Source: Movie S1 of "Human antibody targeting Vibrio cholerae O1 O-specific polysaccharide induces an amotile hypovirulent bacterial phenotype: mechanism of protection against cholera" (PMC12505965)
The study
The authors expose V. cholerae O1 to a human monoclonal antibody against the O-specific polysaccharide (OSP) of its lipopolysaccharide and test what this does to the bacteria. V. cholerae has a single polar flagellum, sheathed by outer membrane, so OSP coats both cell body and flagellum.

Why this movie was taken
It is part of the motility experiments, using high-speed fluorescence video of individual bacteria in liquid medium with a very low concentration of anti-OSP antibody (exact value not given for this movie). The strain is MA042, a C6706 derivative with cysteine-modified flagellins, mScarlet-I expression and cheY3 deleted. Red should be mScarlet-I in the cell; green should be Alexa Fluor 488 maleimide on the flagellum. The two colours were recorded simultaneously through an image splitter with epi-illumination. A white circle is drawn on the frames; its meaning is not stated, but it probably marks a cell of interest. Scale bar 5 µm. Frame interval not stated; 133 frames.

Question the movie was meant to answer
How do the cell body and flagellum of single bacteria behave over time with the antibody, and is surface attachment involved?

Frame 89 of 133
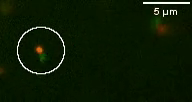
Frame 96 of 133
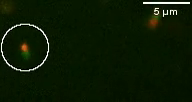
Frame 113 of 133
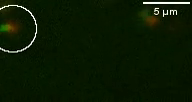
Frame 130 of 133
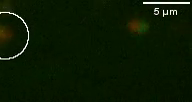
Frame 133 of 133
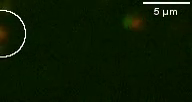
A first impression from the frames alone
Travel collapses while rotation continues at least as fast. Frames: the cell loops at 0.5-1 µm per frame up to frame 127, then its body stays within about 0.2 µm per frame while its flagellum sweeps about 60° per frame in the same sense. Its turning rate stays near 50-60° per frame from looping to pivoting, while its travel first drops and then nearly vanishes. Inference: a failing motor should slow turning along with travel; keeping the turning and losing the travel is what a flagellum rotated toward a right angle to the body would do. With the earlier run this gives a run, loop, pivot series in one cell, which could be stepwise accumulation of cross-links. Polar capture by a surface with a tilted body could also give a pivot.

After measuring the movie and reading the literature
Looping cholera cell suddenly pivots on the spot
One cholera bacterium swimming in small circles abruptly stopped travelling and turned about a fixed point under its own body for about one revolution, which fits being caught by a surface better than having its tail bent by antibody, though the surface itself was never imaged.

The cause of this event is untested: the glass was not imaged, and no pilus mutant, stronger flow or no-antibody movie is available. The event is one cell, six steps, about 1.1 turns.

What is seen is clear. A second, uncircled cell at upper right swims in small circles from about frame 70. At frame 127 travel stops within one frame. Body steps fall from 0.6-0.8 µm to 0.19±0.02 µm; all six are at or below 0.22 µm, against none of 23 earlier clean steps. The flagellar end speeds up to 0.90 µm per frame, and turning goes on in the same sense, 65±10 degrees per frame against 44-52 before. Brightness and blur hold steady.

The motor is therefore probably still working. The first reader inferred a flagellum pulled toward a right angle, in stepwise stages. The measurements do not favour this. A free bent swimmer still pushes itself along, so it should circle rather than spin on a fixed spot. What changes is the centre of rotation, which jumps from beside the flagellum to within 0.2 µm of the body centroid. The blurred image shows no step toward a right angle, and the cell sped up just before it stopped.

Being caught by a surface fits better, at about 60%. The cell arrived sharp and straight, blurred as looping began and stayed so for 60 frames, as if confined to one plane. The pivot point moved 0.011±0.005 µm per frame, whereas the late loops drifted left at 0.05-0.12. This drift contrast is only moderate evidence: earlier loops drifted little or rightward, and one sparse looping window gave 0.025±0.016. A pilus, the antibody or plain stickiness could each be the anchor.

The behaviour has precedent. V. cholerae orbits near surfaces using MSHA pili (PMC4624765) and then swings about a pilus anchor, which can lie under the body (PMC8282333). The strain's listed genotype has no pilus deletion.

Movie S2 shows no such transition. Its arrested cell does have a kinked body and flagellum, which shows that such geometry exists, but that cell turns only 3.4 degrees per frame and drifts.

The passages read in the source paper do not mention this cell; the legend concerns the arrested one, and the text reports no flagellum-body cross-linking. Nothing here contradicts that. Related work describes arrest as binary (PMC8092325). A longer record focused at the glass, with a pilus mutant, would settle it.

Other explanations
1. First reader: a free cell whose flagellum is held near a right angle by OSP cross-links (about 10%). For: turning persists, so the motor works; and such geometry does occur, since the arrested cell in Movie S2 shows a strong body-flagellum kink (by eye). Against: that kinked cell, 1 of 1, turns only 3.4 degrees per frame and drifts with the flow; in our cell no angle change is measured (blurred); a free rigid swimmer with thrust should still translate or circle, yet the body-flagellum midpoint moves about 0.5 µm/frame sideways around a fixed point. The switch is one frame, preceded by faster travel, not by graded loss.
2. Swimming along the optical axis with a tilted flagellum sweeping as the body counter-rotates (about 15%). For: V. cholerae bodies counter-rotate, and the rate could be aliased. Against: focus and brightness steady over 6 frames where 0.6 µm/frame would give several µm in a 10 µm channel; body still elongated along the line (ratio 1.25); rate continuous with looping.
3. Standing on one pole on the wall: a variant inside the 60%; tilt cannot settle it.
4. Hydrodynamic trapping or a lull in flow, no bond (about 10%). For: the circled cell also had a spell near zero drift (-0.003 µm/frame, frames 108-118), and early loops drifted little. Against: does not explain the jump of the rotation centre.
5. Tracking, label or splicing artefact (about 5%): cell clear of label; only near-identical crop pair is 34/35.

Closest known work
Nearest: PMC8282333 (opened, passages read). V. cholerae landing by running or orbiting, then pilus-tethered circular motion about an anchor, which can lie under the body (horizontal cells) or at a pole (vertical cells); flagellum-body misalignment noted. Same: orbit, then rotation about a point beneath the body with a working flagellum. Differs: viscous methylcellulose medium (3.0 and 8.5 rad/s against about 23 rad/s here), labelled pili, direction of circling can reverse, no antibody or flow. Left as new: only one unlabelled-pilus example, in a ΔcheY3 strain with antibody and flow.
PMC4624765 (opened, passages read): near-surface orbiting in tight circles needs MSHA pili; attached cells come from orbiters. No antibody.
PMC8092325 (opened, passages read): anti-O-antigen antibodies; arrest argued to be binary, with the speed of remaining swimmers unaffected; F(ab) data indicate LPS cross-linking is needed.
PMC7683404 (opened, passages read): flagellar tethering or kinking by OSP cross-linking proposed, tethering seen by SEM. No run-loop-pivot series in the passages read.

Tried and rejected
Tracking is biased where the cell passes under the scale label, so those frames (e.g. 84-87, 92-95, 100-103, 107-109) were left out of rate statistics; some windowed drift fits for early loops are therefore sparse. Green-blob orientation seemed to show a flagellum lying across the line, but in loops and pivot alike (-85, -79, 82 degrees), and red spill-over subtraction trims that blob, so it was not used. The out-of-focus left-hand cell was tried as a flow marker but did not give a usable steady drift. Sense of looping as a wall test was dropped because image mirroring is unknown. My first draft called drift the best clue; the short-window control and early loops weakened it, and I lowered the surface explanation from 70% to 60%.

